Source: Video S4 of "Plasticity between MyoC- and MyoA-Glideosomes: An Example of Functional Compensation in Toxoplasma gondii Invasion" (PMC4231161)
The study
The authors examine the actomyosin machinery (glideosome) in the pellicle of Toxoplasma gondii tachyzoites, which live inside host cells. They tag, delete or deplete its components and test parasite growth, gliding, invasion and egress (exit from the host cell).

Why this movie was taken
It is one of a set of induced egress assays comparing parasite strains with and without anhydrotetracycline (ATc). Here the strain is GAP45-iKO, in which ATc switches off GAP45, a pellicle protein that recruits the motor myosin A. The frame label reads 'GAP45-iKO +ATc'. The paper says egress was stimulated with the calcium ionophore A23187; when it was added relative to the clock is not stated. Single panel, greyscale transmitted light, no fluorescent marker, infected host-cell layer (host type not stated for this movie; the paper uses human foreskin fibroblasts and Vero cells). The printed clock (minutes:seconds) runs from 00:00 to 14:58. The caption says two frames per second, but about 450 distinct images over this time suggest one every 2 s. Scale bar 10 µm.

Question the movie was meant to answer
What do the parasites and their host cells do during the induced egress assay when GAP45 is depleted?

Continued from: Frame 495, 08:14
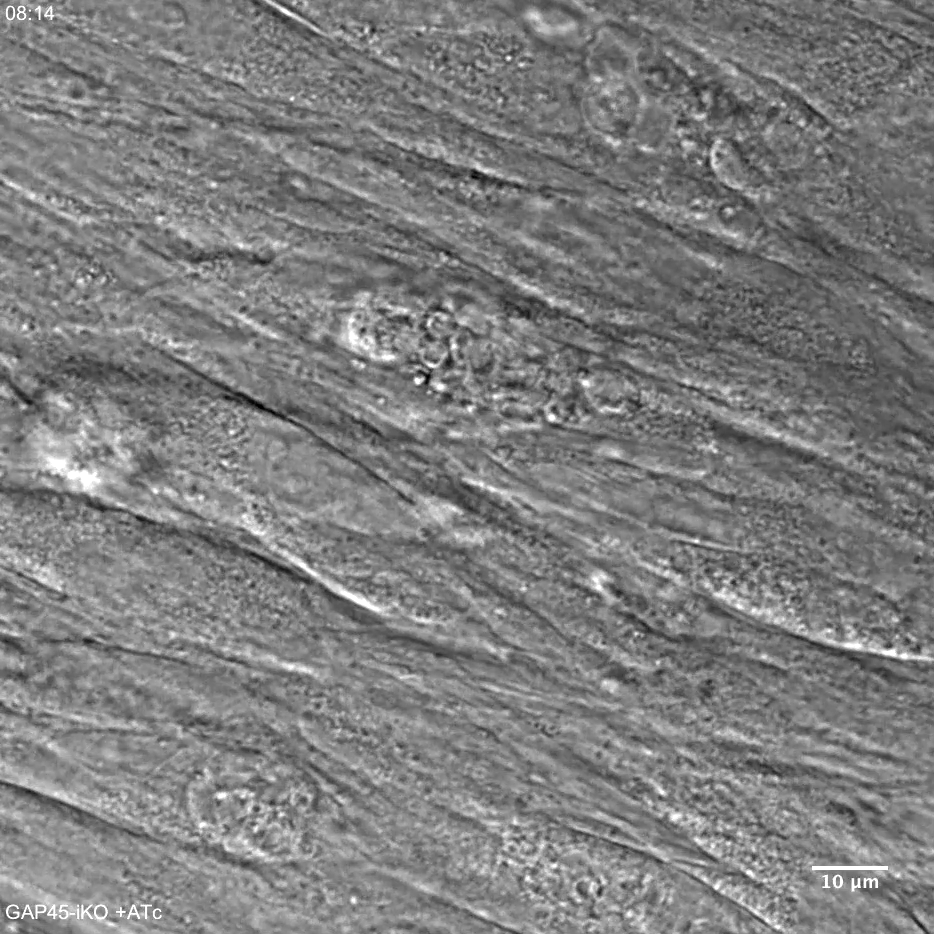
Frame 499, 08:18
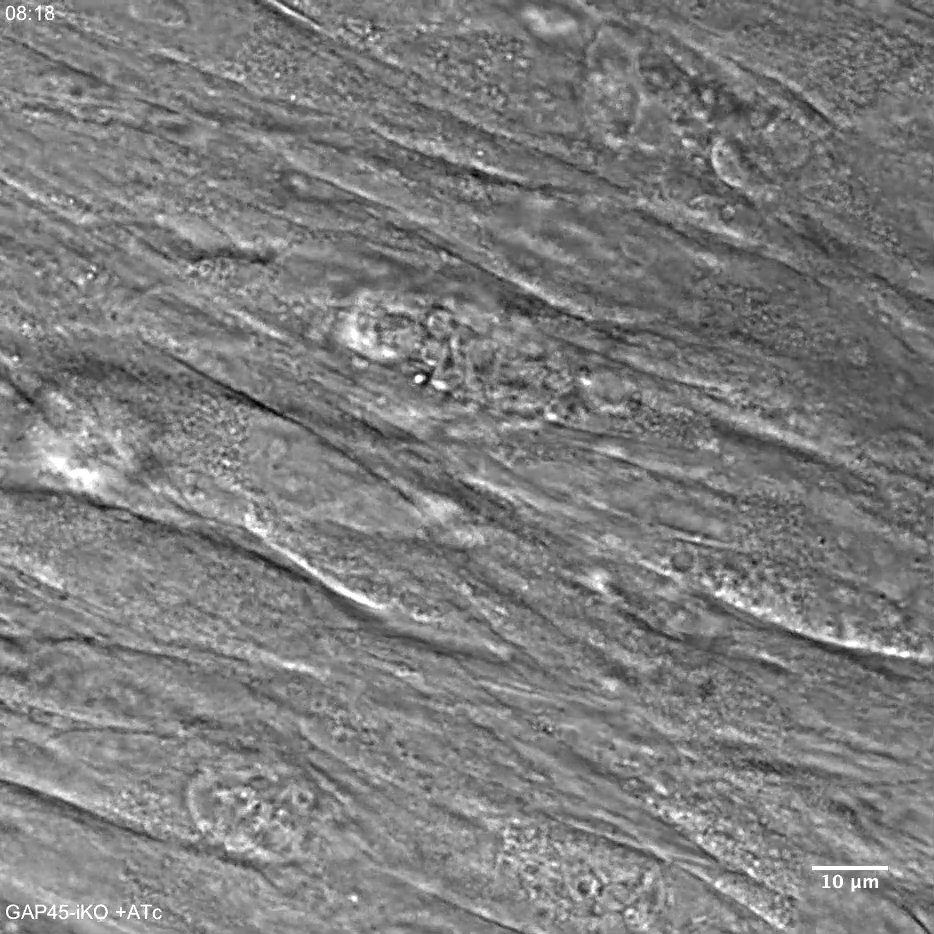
The parasites and host cells do not measurably change state in these four seconds: no tachyzoite leaves its presumed vacuole, and the fibroblasts keep their stretched borders. Fine texture softens within two seconds in widely separated cells while the borders keep their arrangement, which points to a focus step rather than a new wave of calcium-driven secretion or membrane rupture.

That step tests which structures are solid. The rounded outline beyond the tapered side of the central mass dims but stays recognisable, so the spread of contents along that cell does not depend on focal plane alone. The rounded end loses much of its grain in the same step, so that loss cannot yet be read as biology. At the upper right, the separate rounded outlines soften toward one lobed contour.

The curved body beside it and the refractile profiles below the central mass persist through the shift, so they are real structures. The curved body still does not travel, which is compatible with failed egress without GAP45, though it may not be a parasite.

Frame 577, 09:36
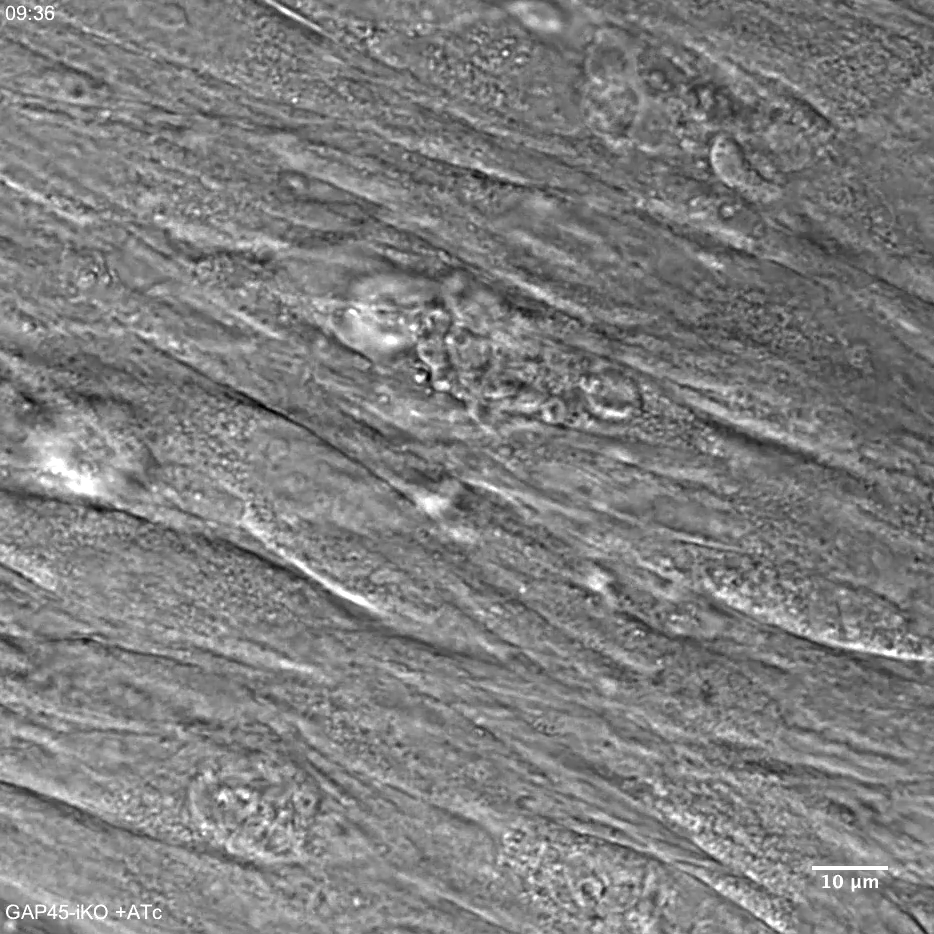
The central infected cell is now changing shape while its contents stay together, and no parasite visibly leaves. After the focus step near 08:16 most of the layer sharpens again, but the rounded end does not regain its grains: by about 08:44 it is a smooth, out-of-focus dome about 10 µm across, with a crease beneath it that is clear by about 09:10. The grains, refractile profiles and rounded outlines now lie mostly beyond the dome, toward the tapered side, ending in a clear rounded profile about 7 µm long. Probably this end of the cell is lifting above the focal plane, through calcium-driven contraction, a bleb filling with fluid, or parasites being pushed upward as the cell thickens.

The profile at the tapered end persists. It could be a rounded tachyzoite or a vesicle, but it does not move away. At the upper right, the curved body also remains in place. Host deformation without dispersal fits an egress block after GAP45 loss, although vacuole rupture is still not demonstrated. Neighbouring fibroblasts remain spread.

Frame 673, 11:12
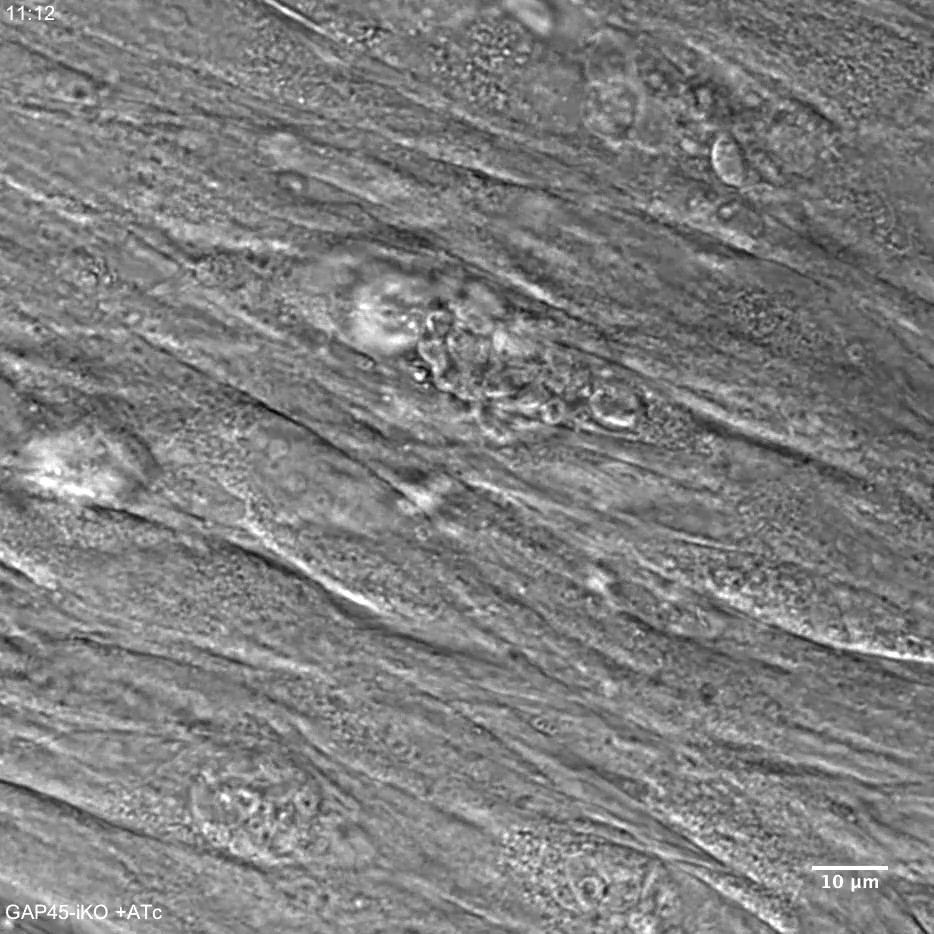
The central infected cell is slowly rounding up while its contents stay together, and still no parasite visibly leaves. Its smooth dome becomes more compact and distinct, mainly from about 10:08. The dome's outer edge draws back by 1 to 2 µm toward the granular mass, and a darker rim forms above it. This gradual inward movement fits cortical contraction and loss of attachment, probably driven by calcium, better than a bleb filling outward, so I now favour local thickening of the host cell. The mass near the left margin also keeps a sharp, dark-rimmed boundary, so that cell too seems to have thickened.

At the upper right, the curved body becomes a closed oval about 4 by 6 µm without travelling. That is plump for a crescent-shaped tachyzoite, but it matches the immobile parasites in the paper's movie of the related GAP45-depleted strain, and GAP45-null tachyzoites are known to round up after they leave the host cell (PMC3954763). A rounded, immobile parasite is therefore a good candidate, with a swollen vesicle the alternative. The clear profile at the tapered end of the central mass shifts by only 1 to 1.5 µm. Host deformation without dispersal still fits an egress block without GAP45, but vacuole rupture remains unproven.

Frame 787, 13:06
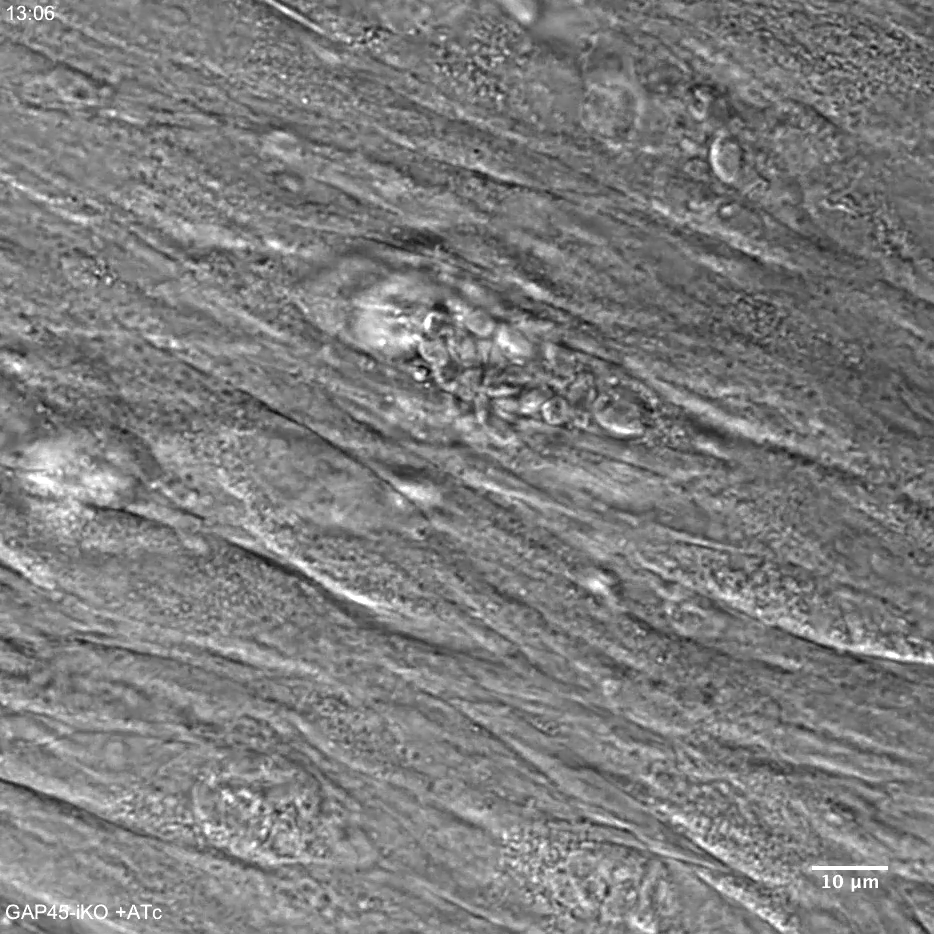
The central infected cell has largely stopped contracting, and its contents remain together with no parasite visibly leaving over nearly two minutes. Its smooth dome keeps its position, so the inward drawing seen by 11:12 has not progressed to collapse; the host cortex has probably reached a new balance between contraction and remaining attachment. Beside the dome, several short, elongated outlines lie at varied angles. They could be tachyzoites that have lost their ordered packing, or swollen vesicles, but they shift by only about a micrometre. The clear profile at the tapered end stays attached to the group and rounds up, widening across its short axis by about 1 µm to roughly 6 by 6 µm, as a swelling vesicle or a parasite losing its shape would.

At the upper right, the oval body stays put, favouring an immobile parasite or a vesicle. The mass near the left margin keeps its dark-rimmed edge, so its rounded form has lasted even though its interior lies out of focus.

This persistent confinement is what an egress block without GAP45 would predict, but an unbroken vacuole membrane would hold the parasites just as well.

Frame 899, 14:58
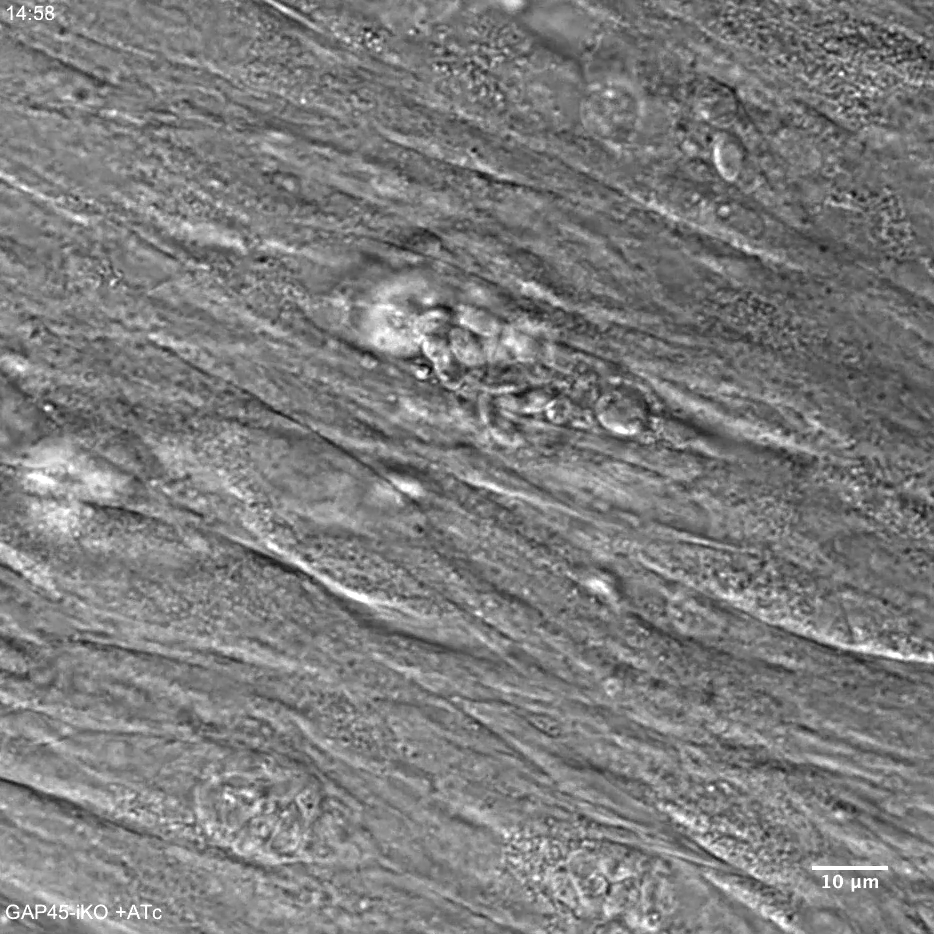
The infected cells end the assay with their contents still confined: by 14:58 no parasite has visibly dispersed and no host fibroblast has collapsed. In the central cell, contrast keeps building slowly, and several rounded bodies about 4 to 5 µm across now stand out between the dome and the tapered side. The clear profile at the tapered end holds its nearly round shape, about 6 µm across, without growing further or moving away. These bodies match the size of the plump, immobile parasites in the paper's movie of the related GAP45-depleted strain. In other work GAP45-null tachyzoites turn from crescent to round after egress as the inner membrane complex detaches (PMC3954763). So some are probably exposed, rounded parasites, with swollen host vesicles the alternative.

Curved outlines sharpen within the lower-left cluster, but its footprint holds. Granules stay coarse in a cell at the lower edge, perhaps from calcium stress.

Over nearly 15 minutes, then, the host cell deforms locally while its contents barely travel. In the minus-ATc movie of the same strain parasites leave within about four minutes of its clock, so the confinement points to GAP45 loss. Whether gliding itself is what fails is less sure: GAP45-null parasites elsewhere egress at 4% of wild type yet still glide once outside (PMC3954763). Vacuole rupture was never demonstrated.

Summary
Induced egress links two tasks: calcium-triggered secretion that opens the vacuole and host membranes, and gliding powered by myosin A, which GAP45 anchors in the pellicle. From 00:00 to 01:26 the fibroblasts stay spread and the presumed vacuoles keep their outlines. Between about 02:04 and 02:42 the border of the central infected cell rearranges into a lasting fold, and a second cell near the left margin begins to thicken; it stays rounded and sharply edged to the end. From about 05:20 outlines inside the central cell grow steadily more distinct: rounded profiles gather by 06:00 and others appear toward the tapered side by 07:40. Meanwhile the rounded end draws inward by a few micrometres, and by 08:44 it has become a smooth dome that tightens slightly by 11:12 and then holds. By 14:58 the fine grains have given way to rounded bodies of about 4 to 6 µm, which stay where they formed. They are probably individual, rounded, immobile parasites, although swollen vesicles are not excluded. Calcium, secretion and motor activity are not visible. No parasite visibly disperses, and no host cell collapses. Focus steps near 01:24 and 08:16 change texture, but the main changes outlast them.

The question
The movie answers it in part. With GAP45 depleted, the presumed vacuole contents stay confined for nearly 15 minutes while their host cell deforms locally. The paper's other movies give the comparison: without ATc, parasites of the same strain leave between about 03:30 and 04:12 on that movie's clock, and wild-type parasites leave by about 02:30. In the related strain lacking GAP80 and depleted of GAP45, parasites resolve into plump bodies that mostly stay in place, much as here. The confinement is therefore best explained by loss of GAP45, and other work agrees: GAP45-null parasites egress at 4% of wild type (PMC3954763). Which step fails is less clear. The same study found that they still glide, less efficiently when spherical, so a shape or pellicle defect could matter alongside weak motor anchoring. Motility is not needed to open the vacuole, because ordinary parasites stopped with cytochalasin D still permeabilise it (PMC6294395). The newly distinct outlines would fit such permeabilisation, but no marker shows it, and the ionophore's timing and the remaining GAP45 are unknown.

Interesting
First, the central cell remodels while the lower-left cluster barely changes. One granular cluster in the related strain's movie likewise stays unchanged while its neighbours respond. Vacuoles may differ in maturity, GAP45 depletion or membrane damage, or the unresponsive structures may not be vacuoles. I am fairly sure of the difference, but not its cause. A parasite surface marker, a DNA stain and a vacuole-lumen reporter would separate these.

Second, the bodies that appear are round rather than crescent-shaped. The profile at the tapered end rounds up to about 6 µm, mostly between 11:12 and 13:06. GAP45-null tachyzoites round up after egress as the inner membrane complex detaches from the plasma membrane (PMC3954763), so rounding here may mean that they already sense an opened vacuole. I am moderately sure of the rounding and less sure of the identity. Plasma membrane and inner membrane complex markers, with uninfected ionophore controls, would test this.

Third, the dome forms within minutes but stops short of collapse, perhaps because host contraction balances remaining adhesion, or because parasites too weak to leave are lifted by a thickening cell. This is tentative. Host myosin inhibition, checked for effects on the parasite, plus host actin imaging and a membrane-impermeant dye would distinguish contraction from lysis.

